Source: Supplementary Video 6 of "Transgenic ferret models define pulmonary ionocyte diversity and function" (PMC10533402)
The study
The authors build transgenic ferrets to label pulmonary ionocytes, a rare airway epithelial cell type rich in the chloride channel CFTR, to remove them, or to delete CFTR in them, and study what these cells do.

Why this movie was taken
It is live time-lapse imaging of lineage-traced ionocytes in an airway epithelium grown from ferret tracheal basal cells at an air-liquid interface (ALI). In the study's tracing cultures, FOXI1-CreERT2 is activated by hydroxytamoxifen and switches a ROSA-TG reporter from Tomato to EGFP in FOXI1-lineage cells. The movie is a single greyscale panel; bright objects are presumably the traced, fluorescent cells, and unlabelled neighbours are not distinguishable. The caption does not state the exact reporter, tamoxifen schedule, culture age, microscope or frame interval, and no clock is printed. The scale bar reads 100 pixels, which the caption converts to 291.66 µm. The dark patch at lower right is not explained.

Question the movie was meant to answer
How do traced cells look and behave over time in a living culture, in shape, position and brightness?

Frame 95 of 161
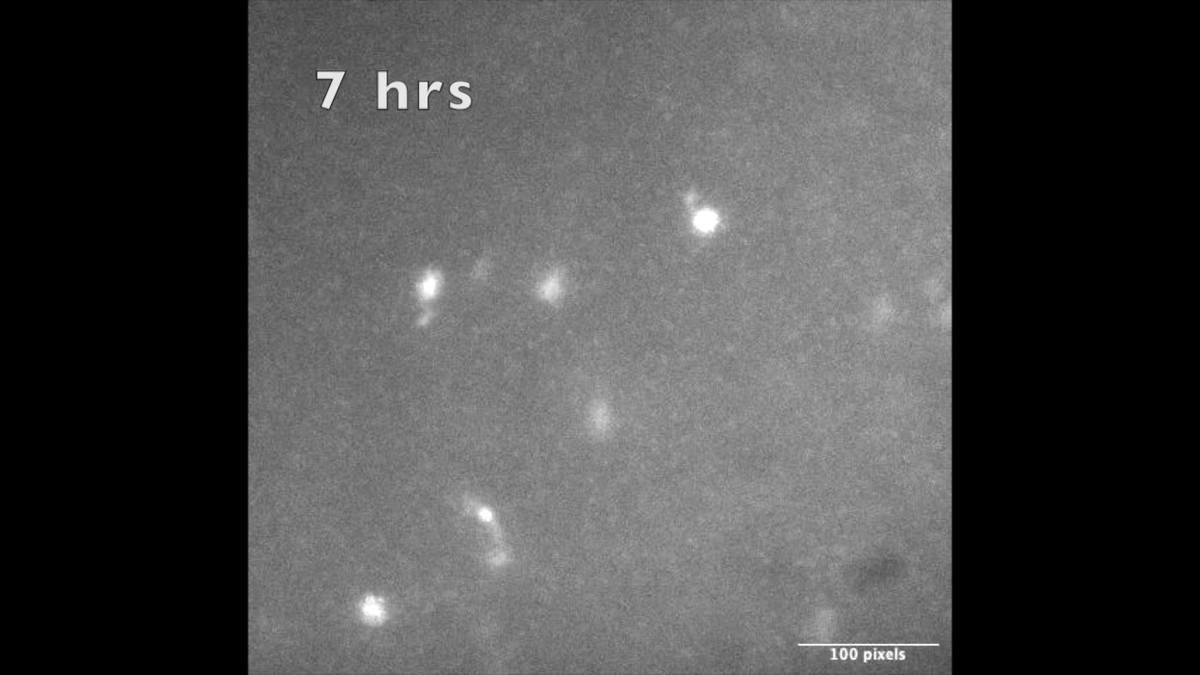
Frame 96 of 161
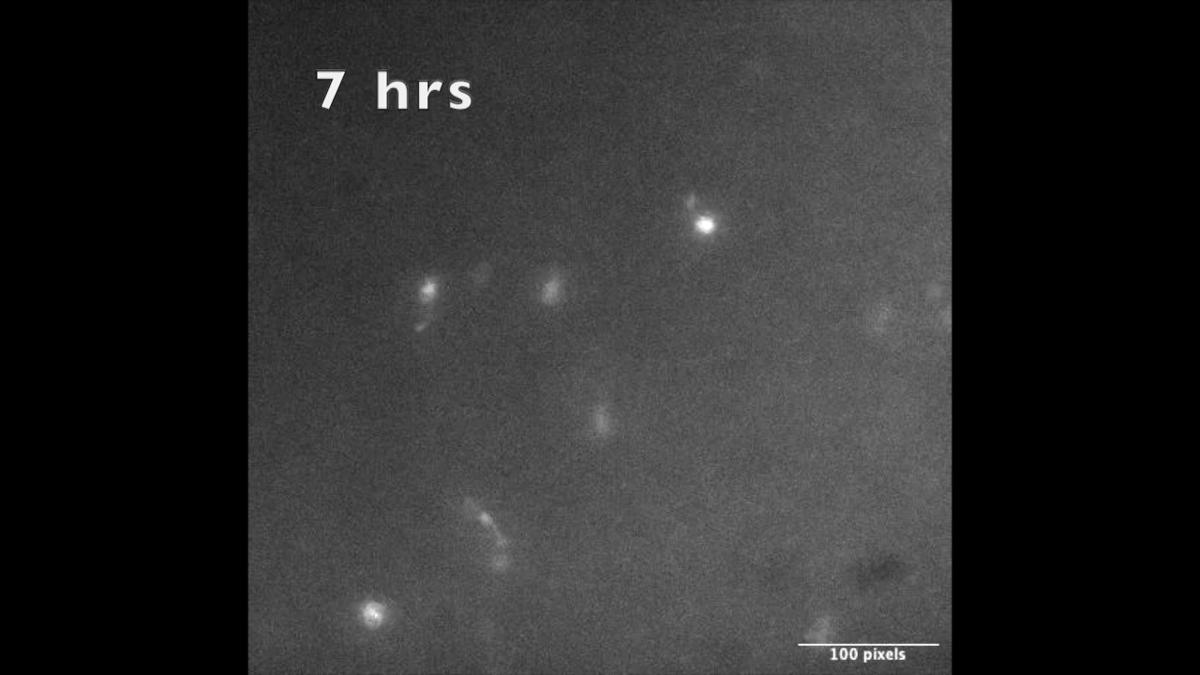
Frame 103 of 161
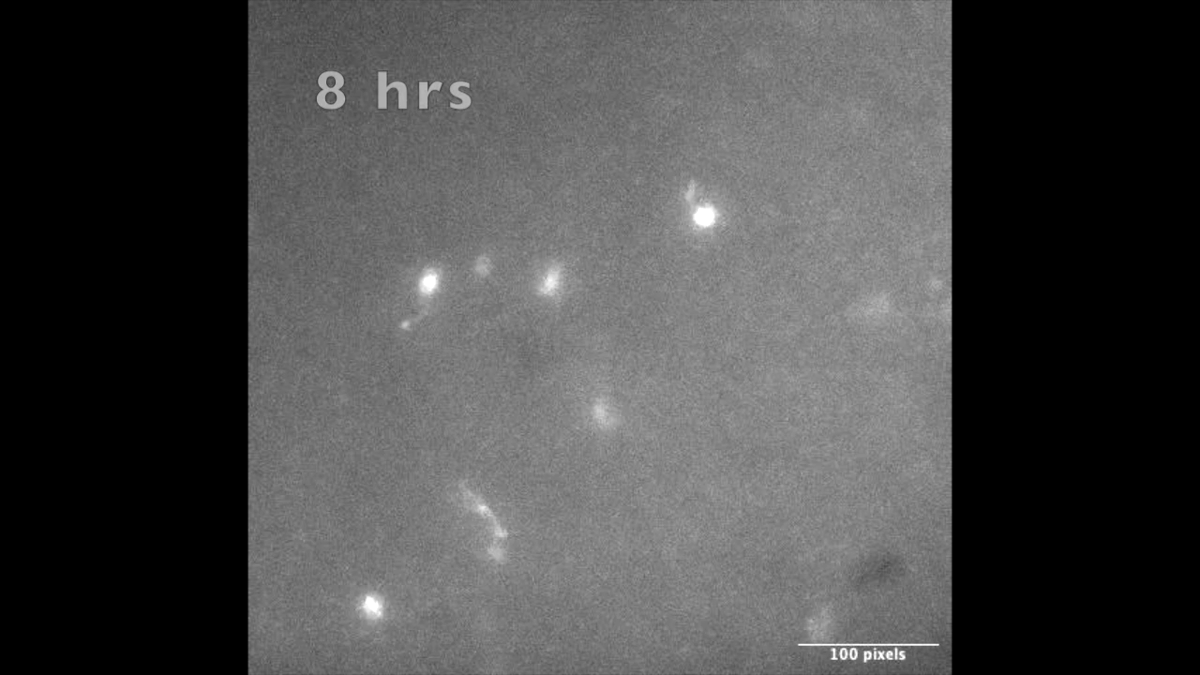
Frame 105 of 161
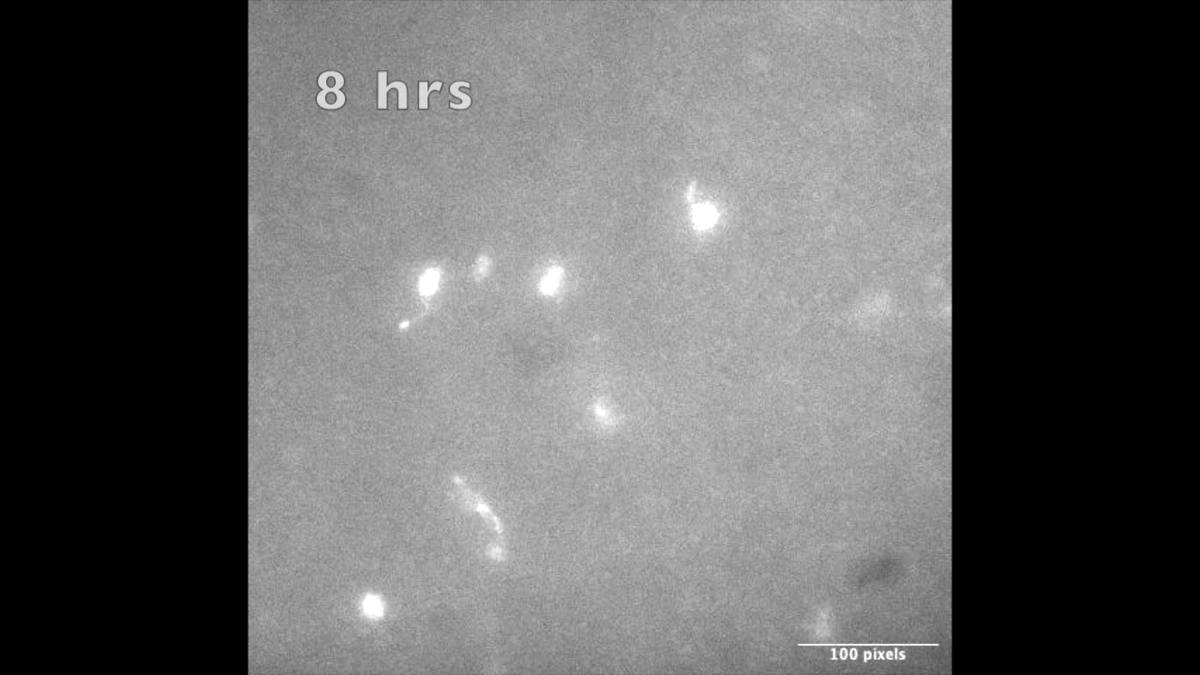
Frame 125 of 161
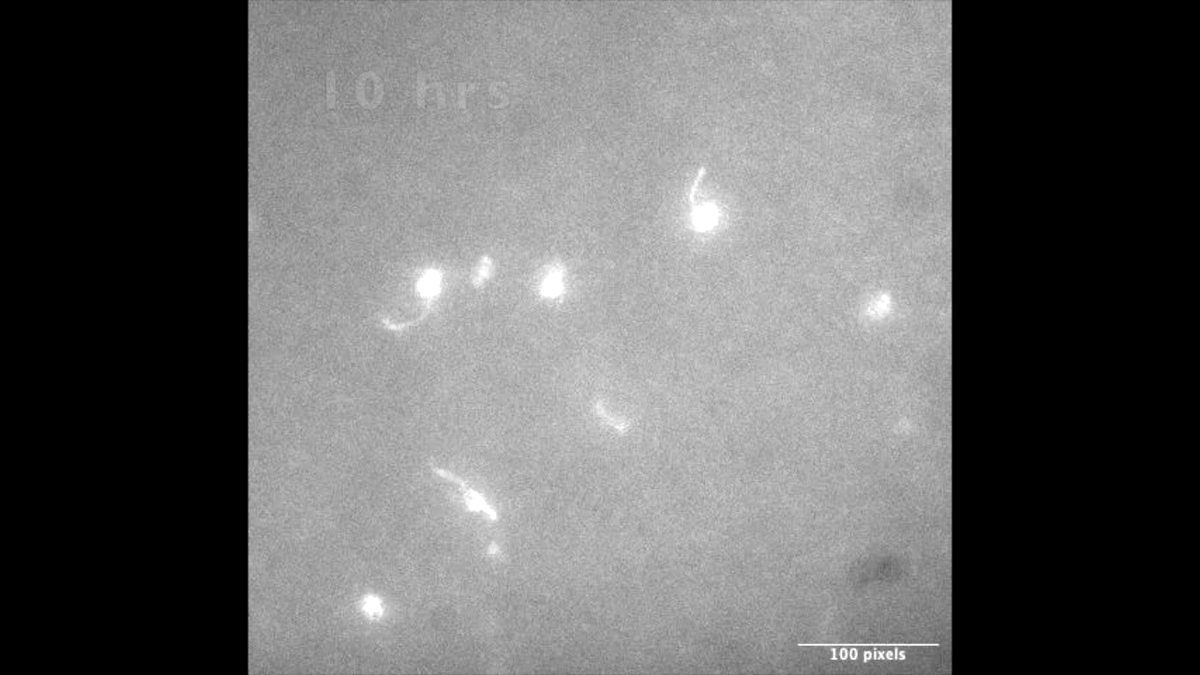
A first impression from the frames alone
A bulb-tipped process grows from a stationary cell and turns by roughly a right angle. Frames: a bulge on the lower side (frame 92) becomes a stalk with a spot (95-97), then a curved thread with a bright bulb (101-124). The tip's path turns from downward to sideways and slightly back up, leaving a bowed stalk by 125-130, while the body and its neighbours keep their arrangement. Inference: a steered, cytoskeleton-driven process with a growth-cone-like tip, perhaps following cell borders or the basal surface or seeking an unlabelled partner. Static appendages on ionocytes are known, but their growth and turning are the informative part here.

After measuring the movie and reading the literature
Airway cell grows a turning, bulb-tipped arm
In one living ferret airway culture, one of about nine marked cells stays put and sends out a thin bright-tipped arm that grows, stalls for over an hour and a half, then lengthens again in a new direction; the paper already says such cells have highly dynamic appendages, but we did not find the path or timing described.

What cannot be tested comes first. This movie has no marker of cytoskeleton, cell borders, depth or partner cells, so 'steered', 'growth cone' and 'seeking a partner' remain guesses. Whether the cell is an ionocyte is also open: depending on when tamoxifen was given, most traced cells may be neuroendocrine or other rare cells.

The visible event is real. In the upper-left traced cell nothing extends beyond the body until about frame 88. A bulge then appears on its lower side, becomes a stalk and ends in a bright bulb. The body keeps its distance from its neighbour B to within a pixel. The tip moves down, then left, settles at frames 101-123 for over an hour and a half, then runs further left and slightly up within three images. The distal direction changes by about 90-110 degrees and the path grows from about 32 to 79 pixels before settling near 70, or about 145 um by the caption's scale. The printed hour labels give about 8 minutes per image.

Focus alone is a poor account. The bulge moves before the shared change in spot size at frame 96, the second burst happens at steady display level and nearly steady spot size, and the future tip position shows no signal beforehand. Exact speeds are less secure, because a thin arm can enter the focal plane gradually.

Extension at the tip is likely but not proven. Across the burst the older stalk moves by about a pixel or less while new length appears beyond it. But it moved 3-4 pixels earlier, the arm rose 3-6 pixels later, and its near part fades after frame 131. A fixed trail holds for the burst only.

The full pattern is seen in 1 of 9 traced objects in one culture. Cell B lengthens an arm it already had, without a sharp turn; cell D changes by eye, but its automatic measurement was inconsistent. No other movie is long enough to test it. Static ionocytes in the paper's other figures and videos already have long, bent and sometimes bulb-ended processes.

The paper says that this very video shows 'highly dynamic appendages' in a subset of ionocytes. What remains is the track of one cell. The nearest other opened work concerns epididymal basal cells and small cell lung cancer cells. This is a modest quantification of an effect the authors announced.

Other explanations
1. Pre-existing process of constant shape entering focus (about 7%). For: shared spot-size drop at frame 96, several processes sharpen near then, clipped display. Against: the bulge moves at 90-95, before that; the tip moves again at 123-128 without such a change; future position dark before. Partial entry into the focal plane could still distort lengths and speeds.
2. Separate cell, or a fragment or nucleus moving along a thread (about 5%). Against a separate cell: it emerges from the body and a stalk stays attached. Movement of contents inside the arm is not excluded.
3. The cell is a traced neuroendocrine or other rare cell, not an ionocyte (about 40%; compatible with real growth). For: with day 1-17 labelling only about 30-40% of EGFP cells carry the ionocyte marker, about 59% of sorted traced cells were neuroendocrine, and traced neuroendocrine cells have long processes. Against: with day 14-22 labelling essentially all are marker-positive, and ionocytes in Extended Data Figs. 2-3 have long, sometimes bulb-ended, processes. The schedule for this video was not found.
4. Swinging or bending alone (under 5%): cannot give the added length, but some sideways movement is measured.
5. Shared trigger such as light or handling: B and D lengthen in overlapping hours. Untested.

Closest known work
Nearest: PMC10533402 (opened), the source. Same movie; announces dynamic appendages on a subset of ionocytes and shows static bent and bulb-ended processes. Left as new: one cell's track, that is, emergence, stall, burst, turn and lengths.
PMC4754344 (opened by passages): epididymal basal-cell axiopodia extend and retract, 7 um amplitude, 135 min period. Same: dynamic process of a cell in a pseudostratified epithelium. Differs: basal-to-apical axis, oscillating, much smaller, other cell type; its trachea data are static.
PMC6940020 (opened by passages): small cell lung cancer cells with dynamic axon-like protrusions, often 5-10 cell diameters long, 15-min time-lapse. Same: long neurite-like arms. Differs: tumour cells that migrate.
PMC10575720 (opened, keyword search): ionocyte function; no process dynamics in the passages returned.
PMC5818004 and PMC11528218 (abstracts only): dynamic protrusions in zebrafish islet cells; invading zebrafish ionocytes.
Seven searches returned no paper tracking process growth in a pulmonary ionocyte.

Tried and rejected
Thresholded connected-component length: failed, halo merged with body. First alignment: mis-centred at frames 101-103, replaced; the a check path windows used it, affecting a minority of frames. Per-frame stalk position: too few detections (no frame at x = -8 or -14 after 131), so window averages with resampling were used. Whole-movie fixed trail: not upheld, since the stalk moves 3-4 px before and 3-6 px after the burst; claim narrowed to the burst. Repeat of the turn in B: not found; its arm reaches about 28 px at 53-75 and about 48 px at 125-130 with gentle curvature, and its base also shifts 3-5 px before 115. Automatic arm length of D: inconsistent between windows, its growth and shortening are by eye only. Duplicate frames are from frame-rate conversion.

